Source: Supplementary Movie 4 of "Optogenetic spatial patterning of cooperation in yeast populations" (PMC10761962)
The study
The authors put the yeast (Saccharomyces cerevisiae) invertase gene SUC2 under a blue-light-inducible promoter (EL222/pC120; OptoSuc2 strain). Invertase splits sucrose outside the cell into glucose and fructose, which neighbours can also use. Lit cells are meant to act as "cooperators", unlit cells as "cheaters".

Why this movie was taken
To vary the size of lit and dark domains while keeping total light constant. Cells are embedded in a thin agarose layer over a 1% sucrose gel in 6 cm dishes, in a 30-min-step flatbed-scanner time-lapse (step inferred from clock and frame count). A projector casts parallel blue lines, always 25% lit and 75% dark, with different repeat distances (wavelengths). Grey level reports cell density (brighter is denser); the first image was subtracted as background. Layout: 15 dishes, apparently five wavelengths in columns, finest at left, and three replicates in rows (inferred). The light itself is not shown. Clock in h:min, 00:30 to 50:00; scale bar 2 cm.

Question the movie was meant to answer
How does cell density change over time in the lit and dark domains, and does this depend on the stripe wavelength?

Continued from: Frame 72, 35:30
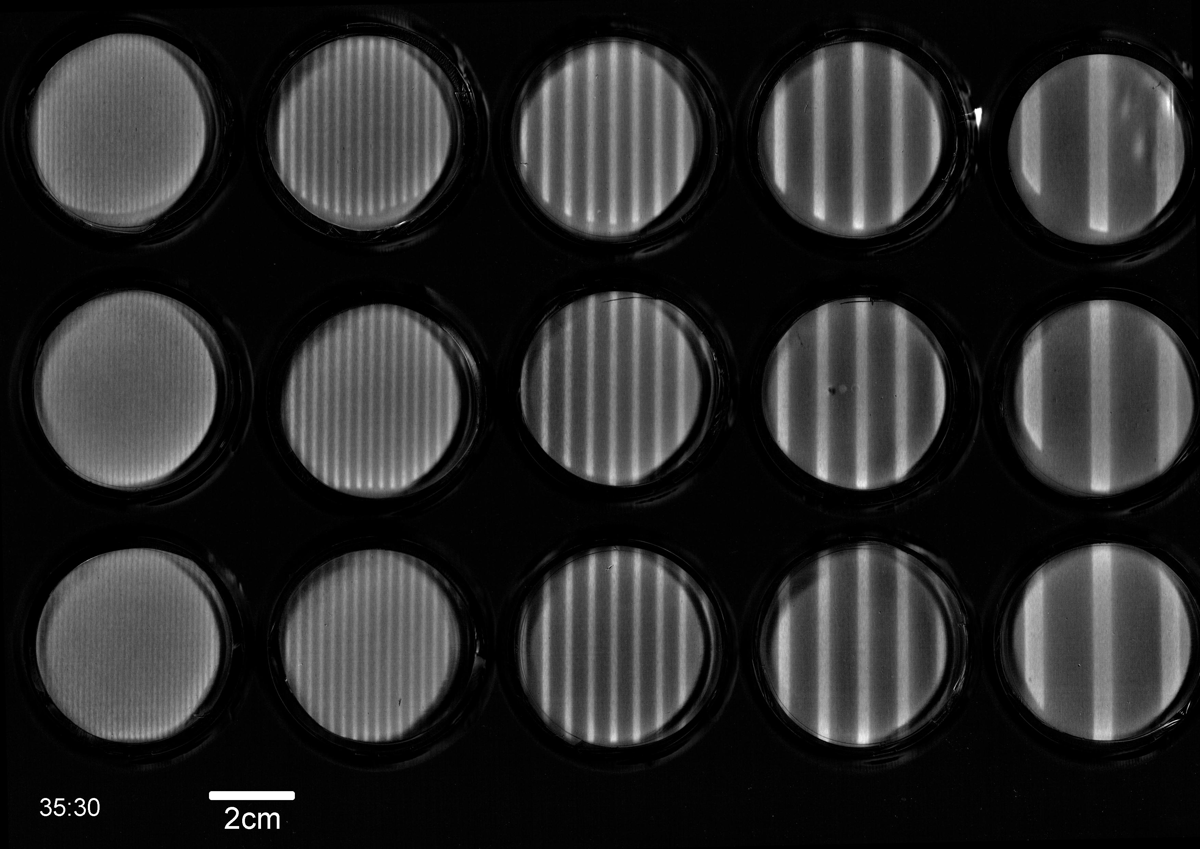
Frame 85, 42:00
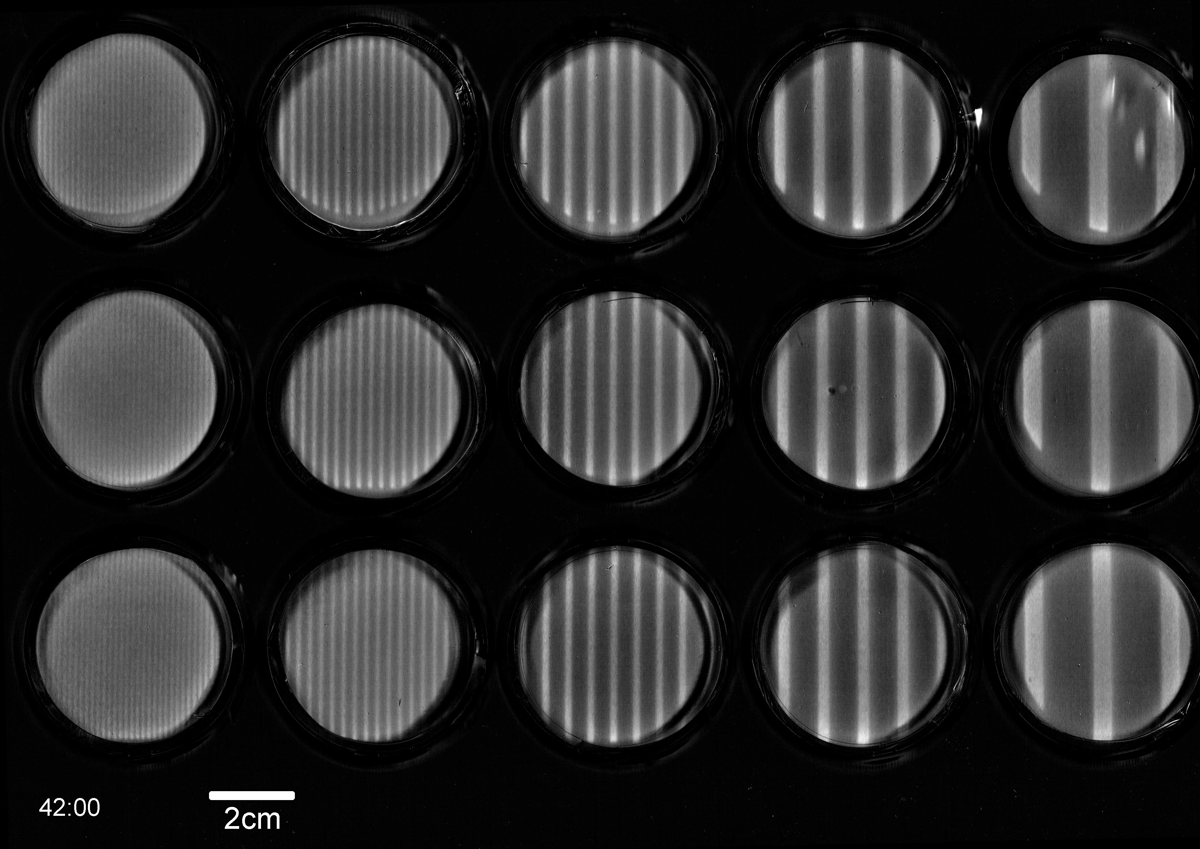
The yeast remain in arrest: between 35:30 and 42:00 neither lit bands nor dark domains gain or lose density beyond scan drift at any wavelength. The patches still growing in one coarsest dish cross the stripes and remain unmatched in its replicates, so they are not evidence of renewed division.

The longer standstill does add something. The bands have now been static for about 13 hours, long enough for sucrose from the middle of a coarse gap to reach the invertase at its edges, yet no edge thickens. Oxygen also looks less likely as the sole brake, because air keeps resupplying it and yeast can ferment without it. Exhaustion of a finite supply, either sugar or another nutrient such as nitrogen, fits better. The steady density also argues against widespread lysis, so most cells are probably intact, whether quiescent or dead.

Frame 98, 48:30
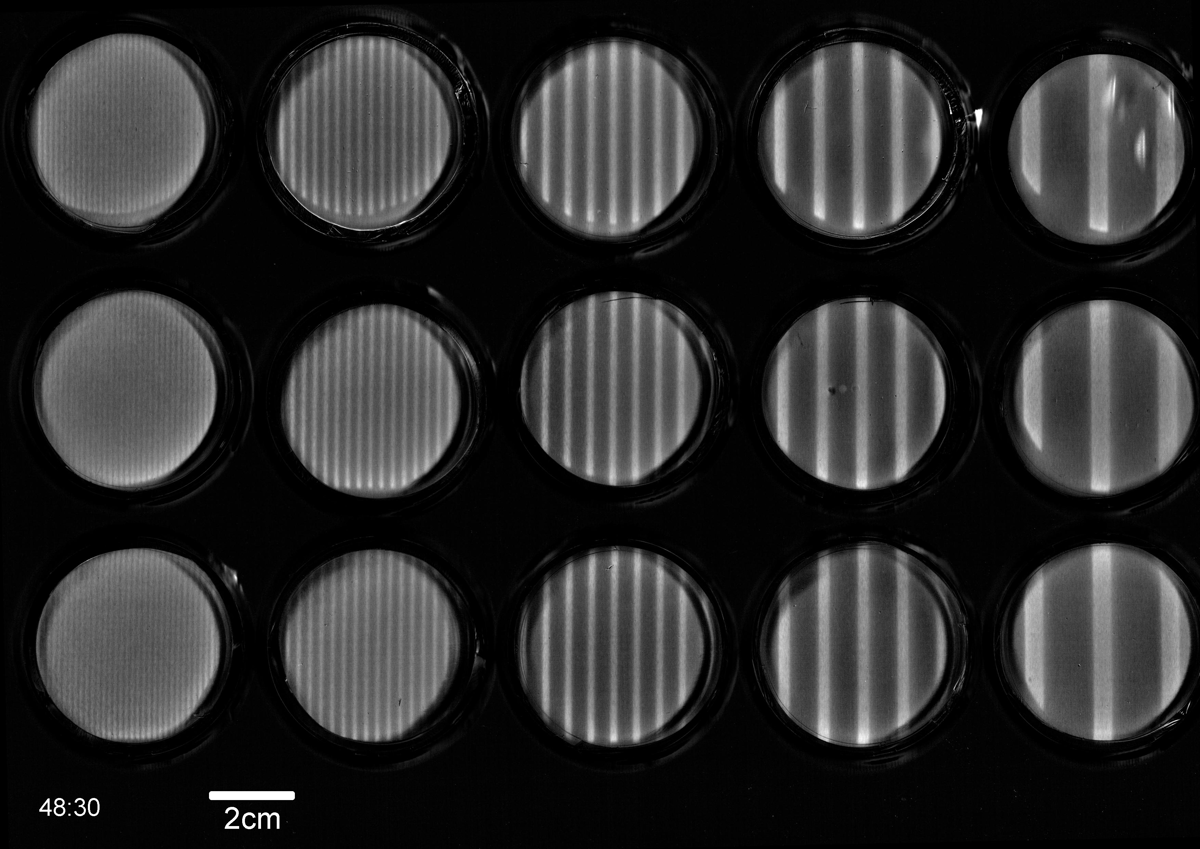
The yeast stay arrested: from 42:00 to 48:30 lit bands and dark domains drift up together by only about 1 to 2%, with no light-related change at any wavelength. A soft glow strengthening at the margin of one second-coarsest dish crosses from band into gap and has no match in its replicates, so it is probably gel lifting or moisture, not growth.

After about 19 static hours, invertase held in the walls of resting lit cells should still split any sucrose reaching it and feed dark neighbours, yet those neighbours do not grow. Either sugar is nearly gone, or the dark cells lack something else or can no longer respond.

The final pattern keeps the effect of wavelength. Finely interleaved populations end almost evenly dense, whereas coarse ones keep dense bands beside sparse domains. Averaged over the dish, the difference is smaller than it looks: the two finest wavelengths exceed the two coarsest by very roughly 10 to 20%, with some replicates overlapping. Short sharing distances may therefore raise total yield modestly, although scattering may not track number linearly.

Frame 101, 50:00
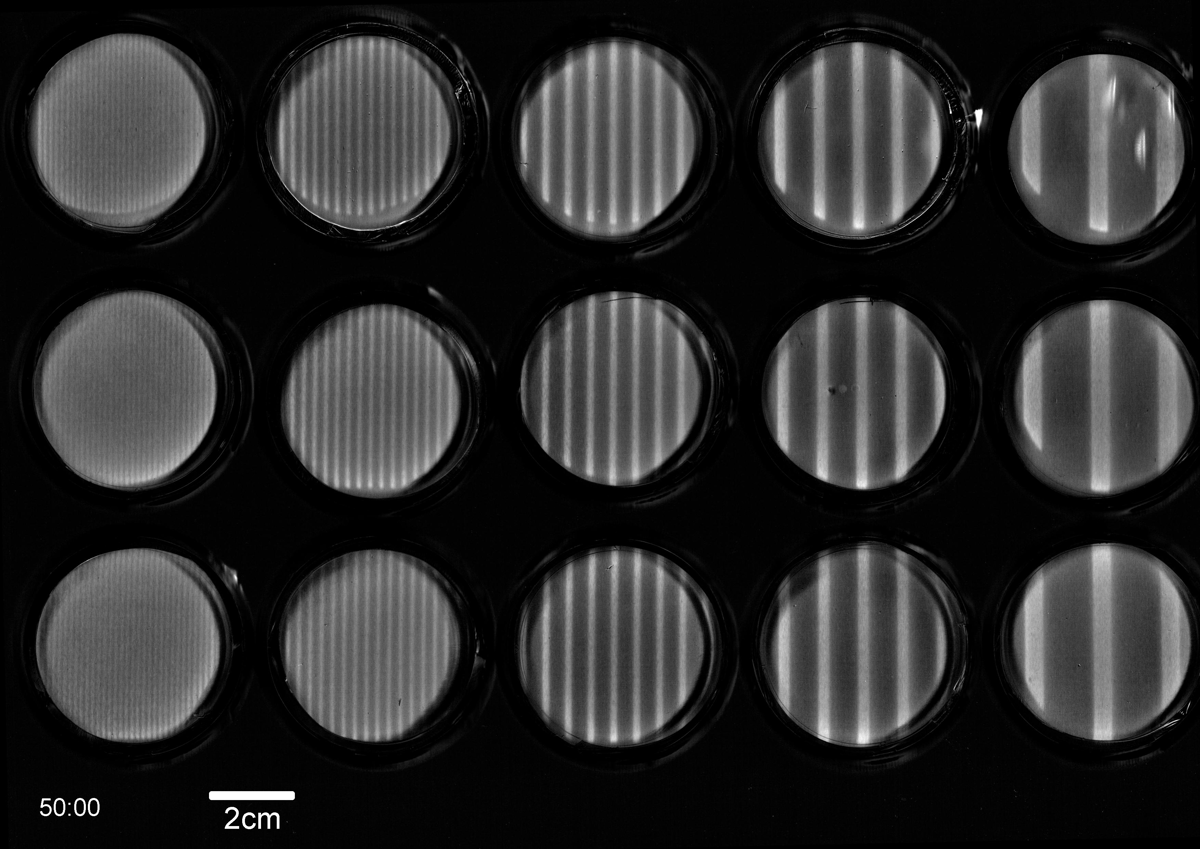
The yeast remain arrested through the end of the recording: from 48:30 to 50:00 no lit band or dark domain changes beyond scan drift, extending the standstill to about 21 hours. Whatever sugar or nutrient ran out has not been restored, and the cells embedded in agarose keep the layout set during growth.

That layout needs care. Across their width, the broad dark interiors end nearly flat and similarly dense in the two coarsest wavelengths, although their distances to producers differ nearly twofold. This need not mean leaky SUC2 or stray light. When the same authors lit single lines, remote dark cells grew sooner beside wide lines than narrow ones, and stayed sparse for more than a day beside the narrowest, so a leak alone is slow. Beside wide lines, growth spread outward until the dark domain was nearly even. Late hexose spreading until another nutrient runs out would do the same here; stray light could still contribute, because wide lines scatter more.

Wavelength therefore shaped who grew more than whether the population grew. Coarse cooperator bands grew early and kept their lead while remote dark cells followed late; finely interleaved producers gained little over their neighbours but raised them almost to their own density.

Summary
OptoSuc2 yeast in blue light should use EL222 to switch on SUC2 and secrete invertase, which splits sucrose outside the cell. Lit cells capture some of the hexose and neighbours can use what escapes. The cells are embedded in agarose, so density records where growth happened.

Bands, presumably the lit quarter, begin to rise above scan noise at about 05:00 to 07:00 in the coarsest dishes. They are clear at the three coarser wavelengths by 10:00, at the second-finest (2.6 mm) by 13:00 and, very faintly, at the finest (1.3 mm) from about 15:00. The finest populations are not slow overall: their average density matches the coarsest dishes to 17:30 and exceeds them by 22:30.

In the coarsest dishes the lit bands grow fastest near 15:30 and almost stop by 22:30. Dark cells deep in the gaps then speed up, growing fastest at about 22:00 to 23:00 and levelling off after 26:00. Growth is nearly over by 29:00, with only drift to 50:00. Exhaustion of sugar or another nutrient is the likeliest cause, but it was not measured. Fine patterns end with dark cells nearly as dense as lit ones, whereas coarse patterns keep dense bands beside sparse domains.

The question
The movie answers clearly for the pattern over time, less so for its cause. In both domains density lags, rises and stops, but lit cells lead. At 13:00 lit bands stand out at coarse wavelengths while the finest dishes show none. At 22:30 the finest dishes are dense and nearly even, and coarse dark domains are still filling. The contrast persists at 42:00 and 50:00 in all three replicates.

Wavelength therefore affects the lit–dark contrast strongly, and delays dark cells far from producers. Lit density at the dish centre rises from the finest to about the 5 mm spacing and then changes little, while dark density falls; this fits the lower cutoff of about 7 mm the authors describe, below which lit bands are too small to retain their sugar. The two finest wavelengths average roughly 10 to 20% denser than the two coarsest, with overlapping replicates, and grey level may not track cell number linearly. Light and sugar are not shown, so sharing is inferred.

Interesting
First, the deep dark cells accelerate just as the coarse bands stall. Stalled producers that still carry invertase may release more hexose; this is a guess, but the timing repeats in all three dishes. The same authors' single-line movie makes leaky SUC2 an unlikely main cause, since dark cells beside the narrowest line stay sparse for more than a day. Switching the light off at 18 h, and seeding the dark domains with suc2Δ cells, would test what feeds them.

Second, lit and dark domains end up static at unequal densities, and band edges do not thicken afterwards. This suggests a shared supply runs out across the gel. In related yeast, producers drain a second nutrient from cheaters around them (PMC8386412). Adding glucose, sucrose or nitrogen at 35 h and staining for viability would separate the options.

Third, lit bands are brightest at their tips near the gel margin, by about half, but the dark gaps also brighten by nearly as much there. This is therefore probably a property of the margin, such as gel thickness, optics or less crowded surroundings, rather than of the producers. Counting cells along bands and gaps would decide.

